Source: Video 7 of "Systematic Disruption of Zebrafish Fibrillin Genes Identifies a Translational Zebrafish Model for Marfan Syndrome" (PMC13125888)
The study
The authors disrupted the three zebrafish fibrillin genes with CRISPR/Cas9 and examined the development and function of the cardiovascular system.

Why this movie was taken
It belongs to a set of four (Videos 5 to 8) that assess vascular integrity. Embryos were injected intravenously at 30 hours postfertilization with 500 kDa FITC-dextran, a large green fluorescent tracer, and the caudal vasculature was filmed at 1 or 20 hours postinjection. Video 7 is a wild-type embryo at 20 hours; Video 6 is an fbn3-/- embryo at 1 hour. So genotype and time are unsure. The captions also give the line as Tg(globin:GFP), in which erythrocytes are green, so dye and erythrocytes share one colour. Single fluorescence panel showing the tail; no printed clock or scale bar; frame interval not stated.

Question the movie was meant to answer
How is the green signal distributed in the tail relative to the vessels at this time after injection?

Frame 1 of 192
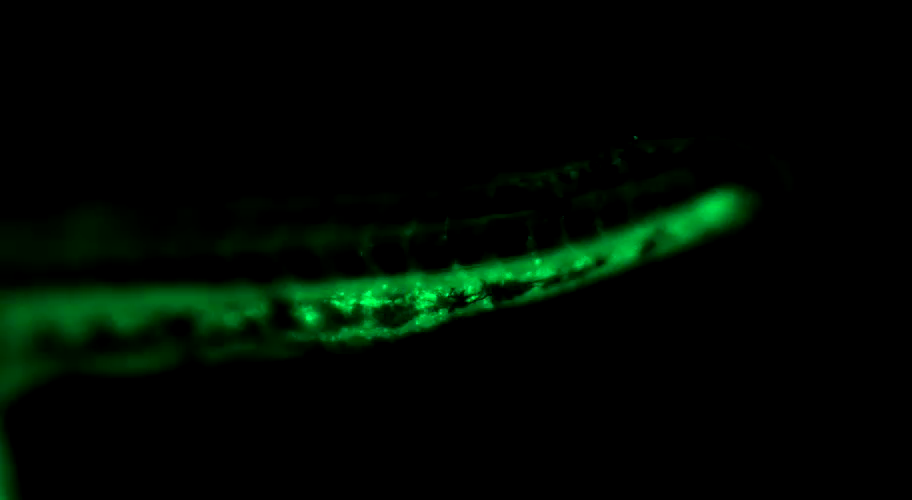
The tail of a zebrafish embryo carries blood toward its tip in the caudal artery and returns it through the caudal vein and its plexus, a mesh of venous channels around the caudal hematopoietic tissue. Thin intersegmental vessels climb between the somites. Endothelial junctions should hold 500 kDa dextran in the plasma, so the tracer tests whether these walls stay tight; fibrillins, which build extracellular microfibrils, could influence wall support. File order makes this most probably the wild-type embryo at 20 hours, about two days old, although the movie itself carries no label.

Here the signal is concentrated in the ventral vascular band, continuous toward the tail tip, while the somite tissue above stays dark. Gaps between the dorsal band and the ventral channel probably mark tissue between plexus vessels, and a branched dark cell across them is probably a melanophore. Intersegmental vessels are faint, consistent with their narrow lumens. There is no obvious widespread leak, although out-of-focus glow could hide a small one, and the display is cut to black at its low end, so very faint tracer would not show.

The brightest clusters lie within the plexus. In other zebrafish work, caudal vein scavenger endothelium and resident macrophages clear particles from the blood (PMC9665412), so these may be cells storing dextran; globin:GFP erythrocytes could contribute too. Whether they move with the blood will help distinguish these, since one frame cannot show flow.

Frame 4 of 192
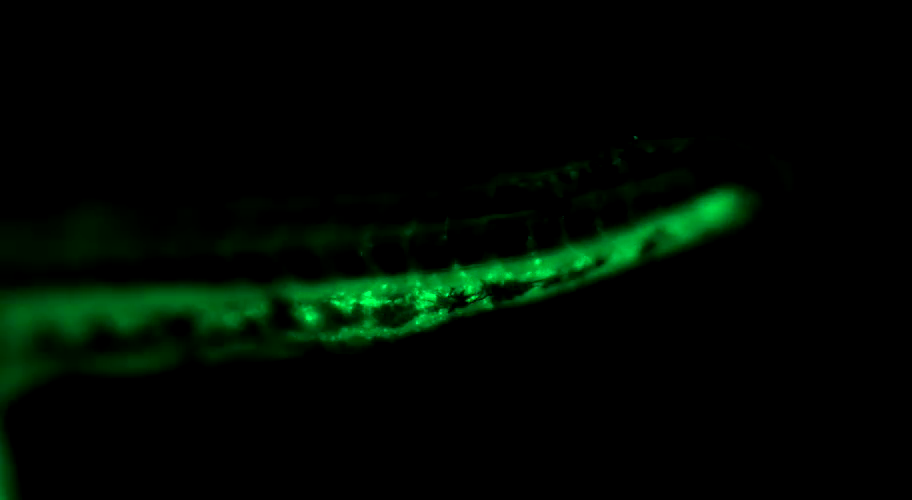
Blood is flowing through the tail in both directions, as an artery and its returning vein should carry it. Grains in the smooth upper band move toward the tail tip and slow as they go, covering about a third of the spacing between intersegmental vessels over these four frames. In the ventral channel, small groups run the opposite way, toward the trunk, nearly one whole spacing in the same time. That identifies the upper band as the caudal artery and the lower channel as a vein. The grains are brighter than the surrounding plasma, so they are probably globin:GFP erythrocytes, although circulating cells that have taken up dextran could look similar.

The brightest plexus clusters beneath the artery stay put while these grains pass, as do the small spots along the intersegmental vessels. That favours cells fixed in or beside the vessel wall, probably scavenging endothelium or macrophages holding dextran. Erythrocytes stalled in a side channel could also stay put. The somite tissue remains dark, but four frames are too few to test slow leakage.

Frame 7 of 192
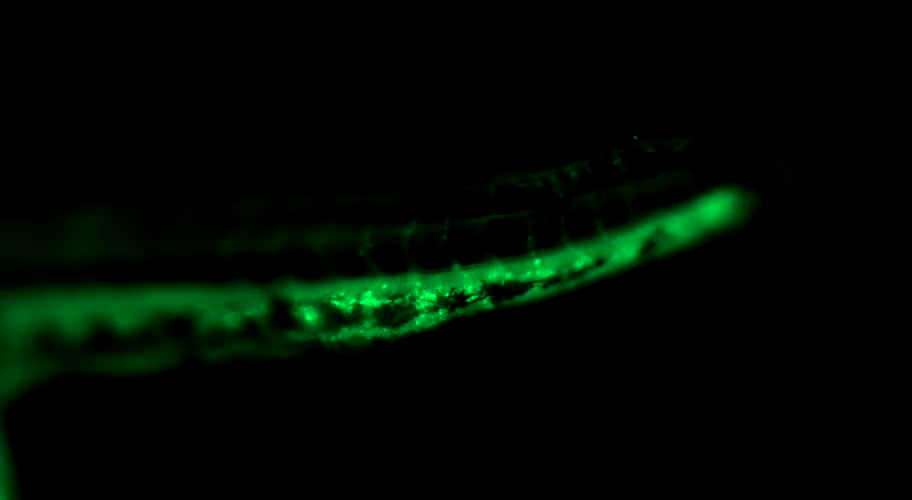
The arterial grains come almost to rest, while venous blood keeps moving toward the trunk. A pause in the artery with continued venous return fits the end of one heartbeat, when pressure in the artery has fallen and the downstream vessels smooth out what remains of the pulse. A grain standing still for a few frames is therefore not necessarily fixed to the wall, and some bright points in the upper band belong to this resting blood.

The clusters beneath the artery, the spots along the intersegmental vessels and the branched dark cell, probably a melanophore, all keep their positions. This cannot separate endothelium from macrophages, since both could sit still over so short a time.

The tracer still outlines the vessels and leaves the somite blocks between them dark, including beside the thin intersegmental vessels, where escaped dextran would show more easily than in the glow around the plexus. A faint lengthwise line joins some of these vessels, perhaps the dorsal longitudinal vessel or a parachordal one. The walls therefore appear to retain most of the dextran.

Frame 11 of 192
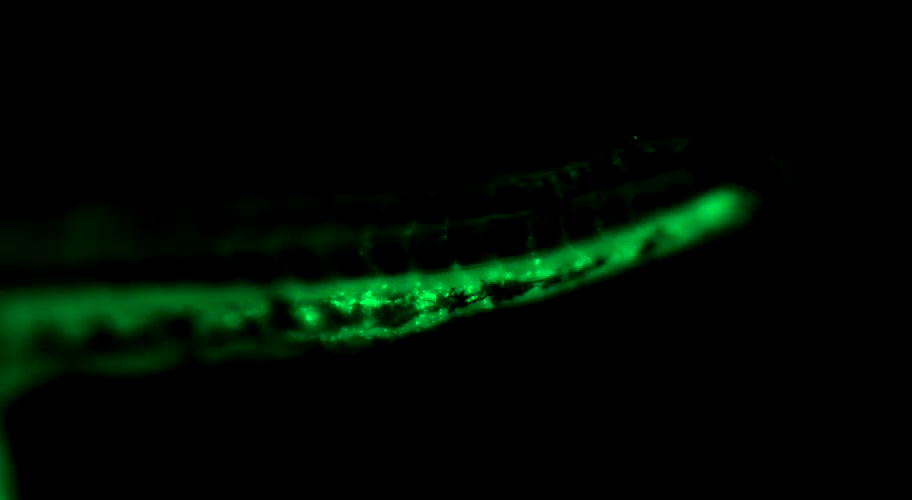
A new arterial pulse sweeps through the tail. The grains that had come to rest beneath the intersegmental vessels are carried off, and the upper band turns smoother, probably because cells now move too fast to be caught as separate points. Venous groups keep running toward the trunk. The slight brightness changes toward the tail tip are therefore probably passing blood rather than dextran arriving, leaking or clearing.

The plexus clusters and the spots along the intersegmental vessels stay behind when the grains leave, which supports their being anchored.

The tip is where the caudal artery normally turns back into the vein, and its smooth, strong signal probably combines both vessels with out-of-focus light. Just before it, dark gaps still separate the upper and lower channels. Some of this darkness may be pigment, so the unchanged dark somites are the better sign that tracer is being retained.

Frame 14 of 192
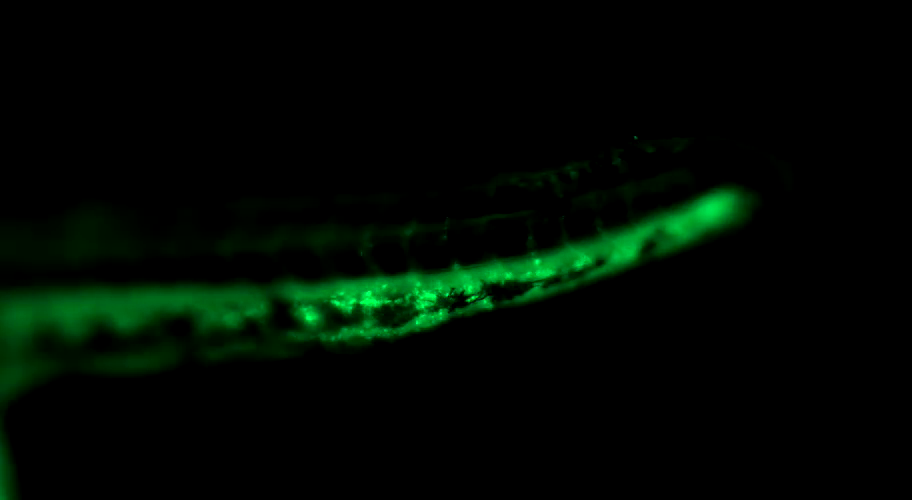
Arterial flow is easing again after the pulse, with few grains in the upper band, and a bright group enters the ventral channel on its way back toward the trunk. The vein thus receives its blood in uneven batches, probably clusters of erythrocytes.

The fixed bright clusters are packed just beneath the artery, with smaller ones along the ventral channel and only a few spots along the intersegmental vessels. That pattern fits uptake by venous plexus endothelium, which in other zebrafish work clears circulating particles (PMC9665412), though macrophages also clear them in this tissue. The apparent lack of spots nearer the trunk may only reflect poorer focus there.

If these are dextran stores, tracer is both inside cells and still in the plasma, which would give part of the smoother signal along with moving globin:GFP erythrocytes. The somites stay dark, with no new sign of leak.

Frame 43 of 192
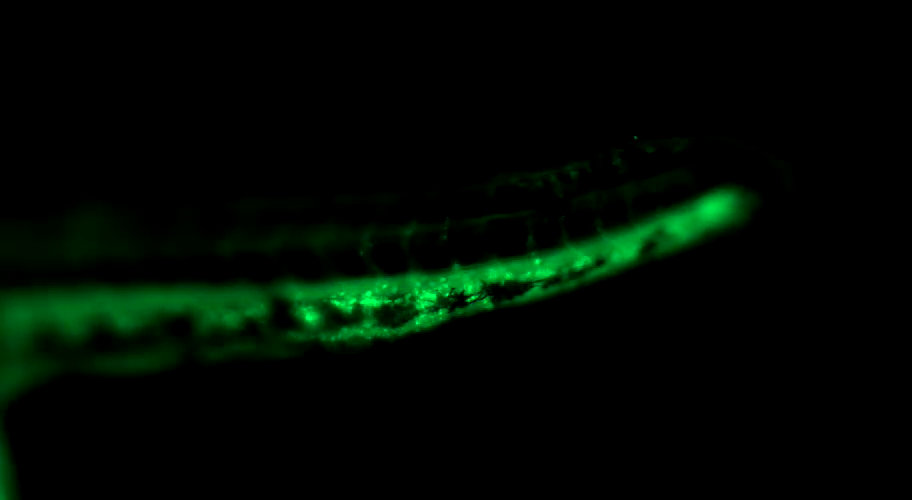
The heart drives blood through the caudal artery in regular pulses. Two more pulses pass in this interval, near frames 20 and 33: each time grains shoot toward the tail tip, slow, rest for two or three frames, and are swept on by the next. The repeat is close to 13 frames, probably one heartbeat. Between pulses the resting grains make the upper band look speckled. In the ventral channel groups return toward the trunk more evenly, as expected once a pulse has been spread out by the vessels in between.

The brightest clusters beneath the artery keep their places through every pulse, which strengthens the case for dextran held in fixed cells over erythrocytes in flowing blood. Scavenging endothelium in the venous plexus is the likeliest holder, but macrophages in the hematopoietic tissue could occupy the same place. The somites stay dark and the gaps in the plexus have not filled, so tracer shows no net escape or build-up.

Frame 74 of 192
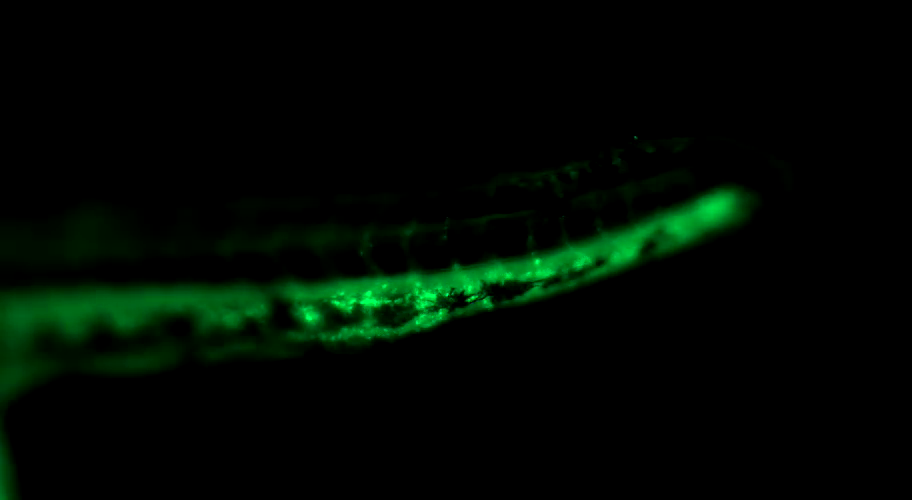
Arterial pulses continue at the same pace, with pushes near frames 46, 60 and 73. Individual grains can be followed as they glide toward the tail tip and come to rest, and others run trunkward along the ventral channel, so the changing speckle among the clusters is circulating blood. The brightest clusters beneath the artery do not take part. Blood in these channels is renewed repeatedly, so the clusters are probably dextran held in fixed cells, unless erythrocytes are stuck in parts of the plexus that are not perfused.

Tracer has neither spread nor visibly cleared, and the somites beside the intersegmental vessels stay dark. These are a better test of the walls than the dark gaps in the plexus, because the darkest gaps have branched, sharp edges and are probably melanophore pigment masking some tracer. Well-spread pigment cells along the ventral tail also fit an embryo of about two days, which leans toward 20 hours postinjection but says nothing about genotype.

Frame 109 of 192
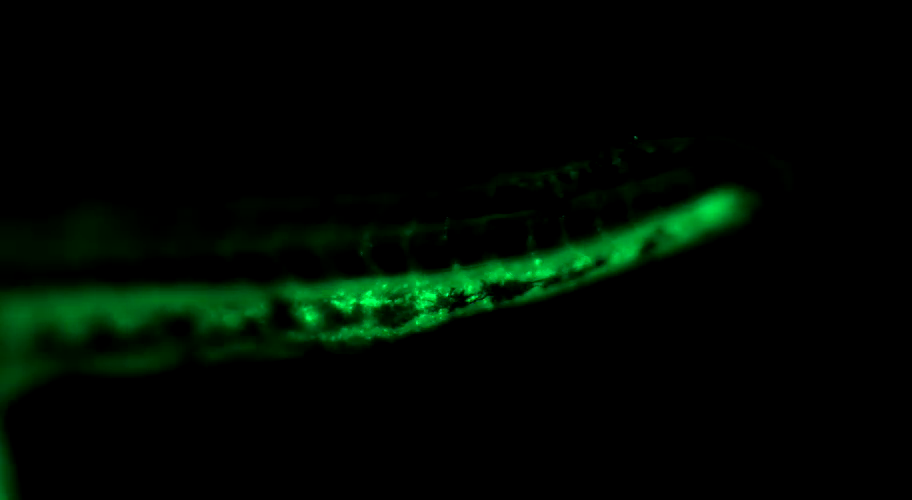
The heartbeat keeps driving grains tailward in the artery, with pulses near frames 86 and 99 and another slow-down by the end, while venous groups return toward the trunk. The brightest clusters keep their places beneath the artery and small spots persist along the intersegmental vessels, so circulating cells, probably globin:GFP erythrocytes, are passing a separate anchored population, probably dextran-storing cells. Erythrocytes stuck in unperfused parts of the plexus could still contribute to the clusters.

The dark somites are best read as a record of the time since injection, not of this short recording. Dextran that escaped steadily should have built up between the intersegmental vessels before filming began, yet little shows there. If this is the 20-hour embryo, the walls have probably kept most of the tracer in over that time, although a slow leak could be diluted, taken up by cells, or lie below the black level of the display.

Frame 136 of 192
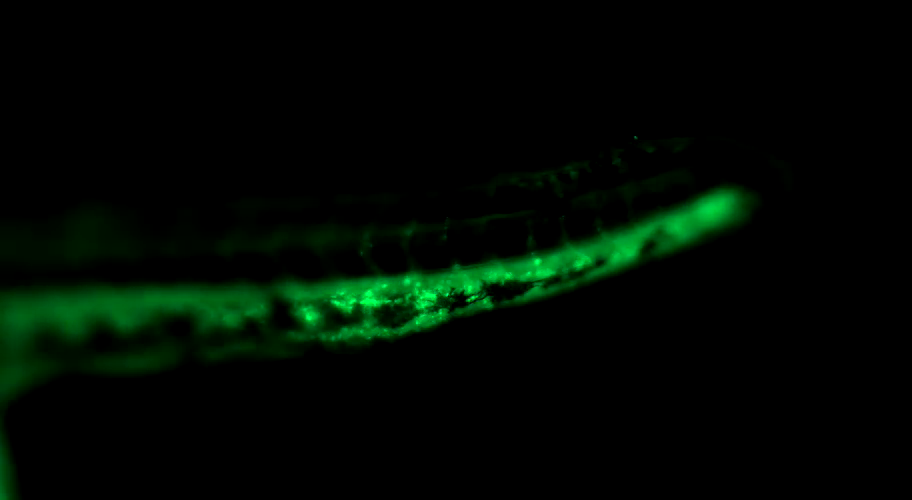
Two more arterial pulses pass, near frames 112 and 125, each carrying grains tailward before they slow and rest. In the ventral channel, a darker stretch also travels toward the trunk, as would happen if a section of returning blood held fewer labelled cells. Venous brightness therefore follows the blood passing at each moment, which makes its flicker a sign of circulation and not of leakage.

The intersegmental vessels behave differently. In a narrow, flowing vessel, erythrocytes pass nearly in single file, yet the small spots here stay in place along the same vessels. They are probably dextran held in endothelial cells or in macrophages against the wall, although cells stalled in a vessel without flow would look the same, and these vessels are too faint here to show whether they are perfused.

The clusters beneath the artery keep their places and the somites remain dark.

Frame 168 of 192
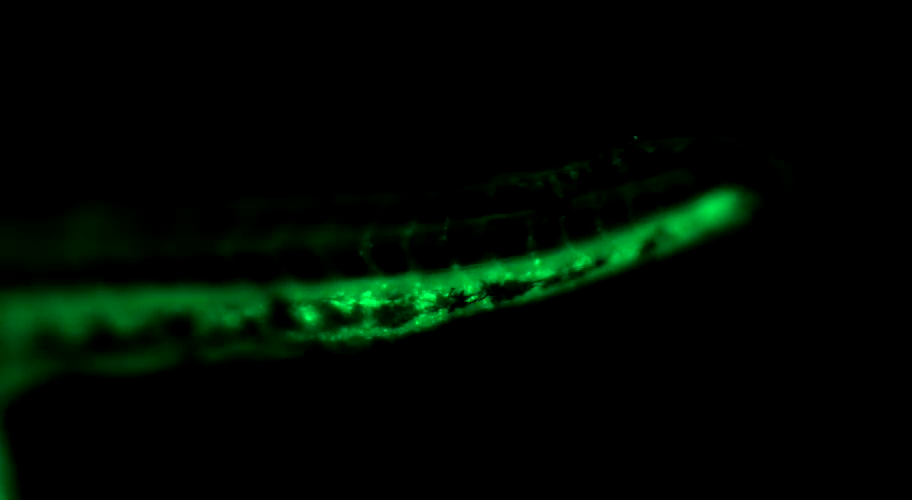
The caudal circulation is carrying cells past a fixed population in the plexus. Pulses near frames 138, 151 and 164 send bright grains tailward in the artery, where they slow and rest before the next, and groups in the ventral channel run back toward the trunk. Dextran of this size should stay outside erythrocytes, so unlabelled ones would show as dark gaps in the plasma. Grains brighter than the plasma fit globin:GFP erythrocytes better, although circulating cells that have taken up dextran could look similar.

The grains leave no lasting trace, and the somites remain dark, so nothing suggests that tracer is escaping. The fixed clusters beneath the artery and the spots along the intersegmental vessels keep their places. The clusters do not visibly grow, but their brightest parts already sit at the display maximum, so added dextran there would not show. Uptake, if it explains them, largely preceded filming or is too slow to register here.

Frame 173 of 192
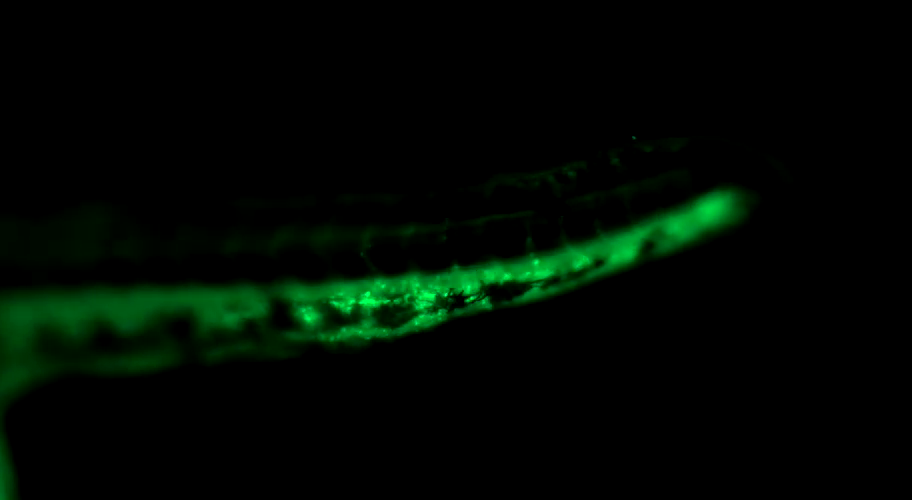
The tail jerks toward the trunk and springs back, most likely in a muscle twitch. Vessels, clusters and the melanophore move together by about a third of the spacing between intersegmental vessels, with a slight ventral dip, furthest at frame 170 and almost back by frame 172. Vessel gaps nearest the trunk hardly move or slip slightly the other way, so the body changes shape instead of sliding as one piece, which argues against a simple bump to the mount. The clusters blur while moving and sharpen at the turning point, so that blur is motion, not tracer spreading. They keep their places relative to the melanophore, so they are probably anchored, although stalled erythrocytes would also ride along.

One intersegmental vessel visible before the twitch is now nearly dark between the artery and the line above, and its neighbours carry weaker spots. Cells may have passed on, but several structures dimmed together as the tail settled slightly away from its old position, so tilt out of focus is more likely. The somites remain dark, so the movement caused no visible leak.

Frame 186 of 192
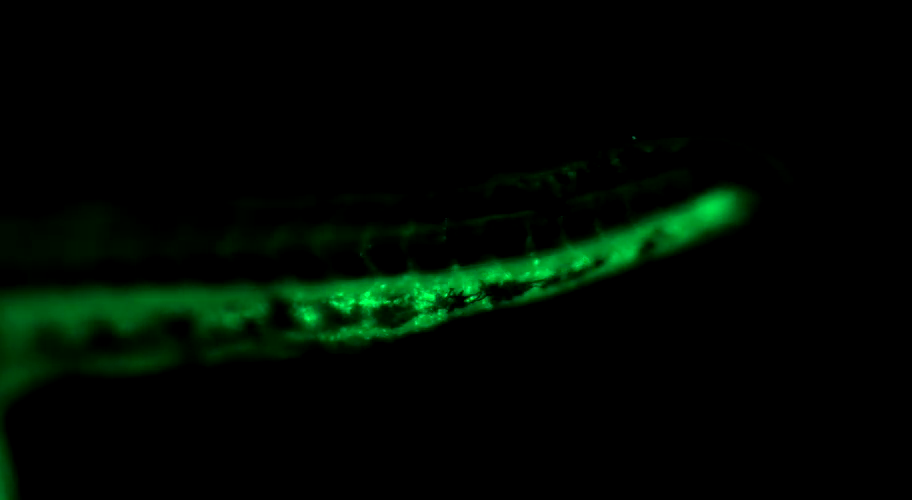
The heartbeat carries on through the disturbance: arterial grains come to rest near frame 176, a new pulse follows, and grains are gliding tailward and slowing again by frame 186, in step with the rhythm before the twitch. Venous groups still run toward the trunk. The twitch therefore did not visibly interrupt flow in the main vessels.

The intersegmental vessel that had nearly gone dark is partly visible again along its old course, with about two-thirds of its earlier signal, while spots on two of its neighbours stay weaker than before. The tail has not returned exactly to its former position, so a lasting small change of tilt or focus explains this better than vessels emptied of cells and refilled, although a brief change in flow in these thin branches could look similar.

The clusters beneath the artery keep their places, and the somites around the recovering vessel stay dark. Its wall thus shows no visible leak after the movement, though too little time may have passed to reveal a slow one.

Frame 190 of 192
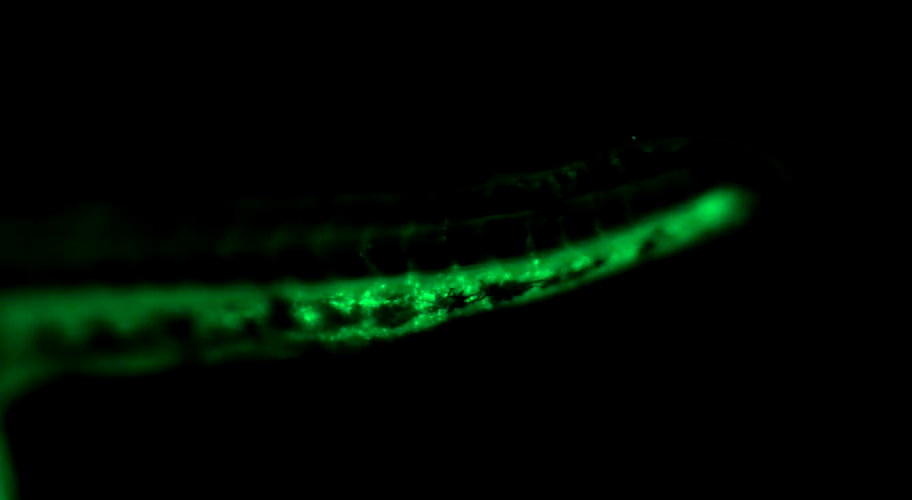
An arterial grain comes to rest just where one intersegmental vessel leaves the artery, making that junction look brighter. It glides tailward over the preceding frames, slows, and then stays almost still through frame 190, as grains have done at the end of each heartbeat. The brightening is therefore passing blood, probably a globin:GFP erythrocyte or a small group of them, and marks neither uptake nor leak. Venous groups keep moving toward the trunk beneath it.

The brightest clusters beneath the artery keep their places, and the somites beside the intersegmental vessels remain dark.

The signal is therefore mainly vascular, with smooth signal probably from plasma dextran and fast-moving erythrocytes, and persistent clusters probably from dextran held in plexus endothelium or macrophages. No leak is visible, although glow around the plexus could hide a small one. If file order is right, this is retention in a wild-type tail 20 hours after injection.

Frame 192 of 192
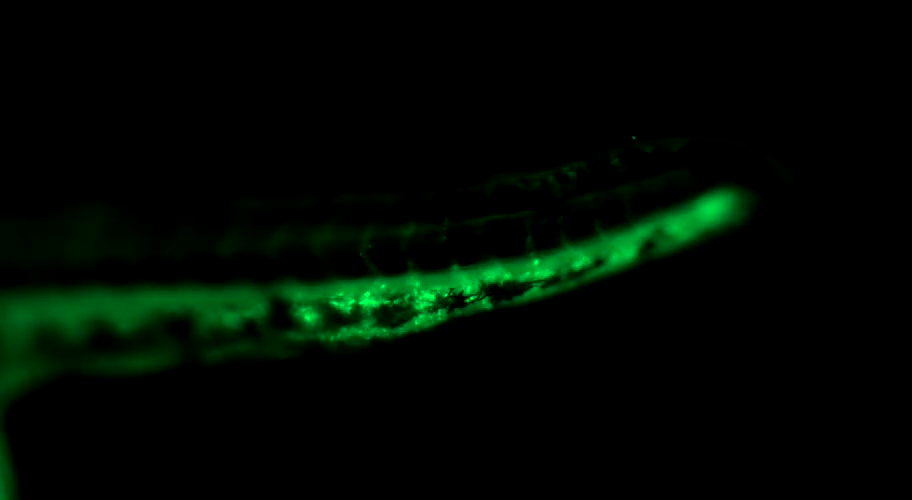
The next arterial pulse arrives as the recording ends. The grain resting where an intersegmental vessel leaves the artery is swept away at frames 191 to 192, and the junction fades with it, which confirms that its brightness was passing blood. The brightest clusters beneath the artery stay fixed through this pulse as through all the others, and the somites between the intersegmental vessels are still dark.

Plasma dextran and fast-moving globin:GFP erythrocytes can both give the smooth vascular signal, since cells that blur during each exposure also look smooth. Because erythrocytes stay inside vessels that can still leak plasma, dark somites show dextran retention only to the extent that dextran supplies this signal. The label is clearly mainly vascular and the circulation clearly runs, with fixed deposits in the plexus that probably hold dextran, but a movie of the tracer alone would be needed to judge wall tightness firmly.

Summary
The zebrafish tail sends blood out through the caudal artery and returns it through the caudal vein and plexus, while intersegmental vessels supply the somites. Tight endothelium should keep 500 kDa dextran in the plasma. From frame 1 to 192, signal stayed mainly in these vessels, with faint intersegmental vessels and dark somites between them. Blood flowed throughout: bright grains, probably globin:GFP erythrocytes, shot tailward in the upper band (the artery), slowed, rested and moved on about every 13 frames, while groups in the ventral channel ran toward the trunk. Bright clusters beneath the artery kept their places through every pulse, probably as dextran stored in plexus endothelium or macrophages, although stuck erythrocytes could contribute. At frames 169–171 the tail jerked toward the trunk by about a third of an intersegmental spacing, most likely a muscle twitch because landmarks near the trunk did not move with it, and was almost back by frame 172. The arterial rhythm continued. One intersegmental vessel then looked almost dark and had regained about two-thirds of its signal by frame 186, which fits a change of focus. No leak followed by frame 192. The frame interval is not stated; if each pulse is a heartbeat at the 120–173 beats per minute reported for 50–56 hours (PMC8589177), the whole movie lasts roughly 5–7 s.

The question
Largely answered, with limits. The signal is mainly vascular: smooth in the artery and venous channels, strong at the tail tip, weak in intersegmental vessels, and concentrated in fixed plexus deposits. Frames 1, 11, 109 and 192 show this, with dark somites each time. File order makes this most probably Video 7, the wild-type embryo at 20 hours, since the first numbered file is itself a movie. The neighbouring recordings fit: the one listed as fbn3-/- at 1 hour has a swollen venous space and diffuse signal beyond it, and the last of the set has bright pools below the vessels and a labelled fin tip, whereas here the tissue below the vein is dark. The remaining recording also has some ventral glow, so a little haze is not diagnostic. The movie itself shows no genotype. Glow around the plexus could hide a small leak, faint leak would fall below the display's black level, melanophores mask some gaps, and dextran and erythrocytes share one colour, so confinement does not firmly prove dextran retention.

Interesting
1. Fixed deposits line the underside of the artery, with fewer along the ventral channel. They could mark local scavenging of dextran. Fixed position is fairly certain; cell identity is not. In other zebrafish work, stab2 is needed for scavenger endothelium to take up some nanoparticles (PMC9665412), but that need not hold for dextran. Red dextran in embryos with endothelial and macrophage reporters would identify the cells, and stab2 mutants would test the receptor.

2. Arterial grains stop between pulses, while venous return looks steadier. Other work also found discrete pulses in the artery and spread-out pulses in the vein (PMC8589177). Direction and rhythm are well supported; that each pulse is one heartbeat is an inference. Filming heart and tail together at a stated frame rate, with red erythrocytes and no dextran, would confirm it and give true speeds in wild-type and fbn3-/- embryos.

3. One intersegmental vessel nearly vanished just after the twitch, then partly reappeared, while flow in the main artery kept its rhythm. Tilt is more likely than a stop in flow, with moderate confidence. Repeating touch-evoked twitches during fast volumetric imaging, with and without muscle paralysis, would show whether movement alters perfusion of the thin branches.

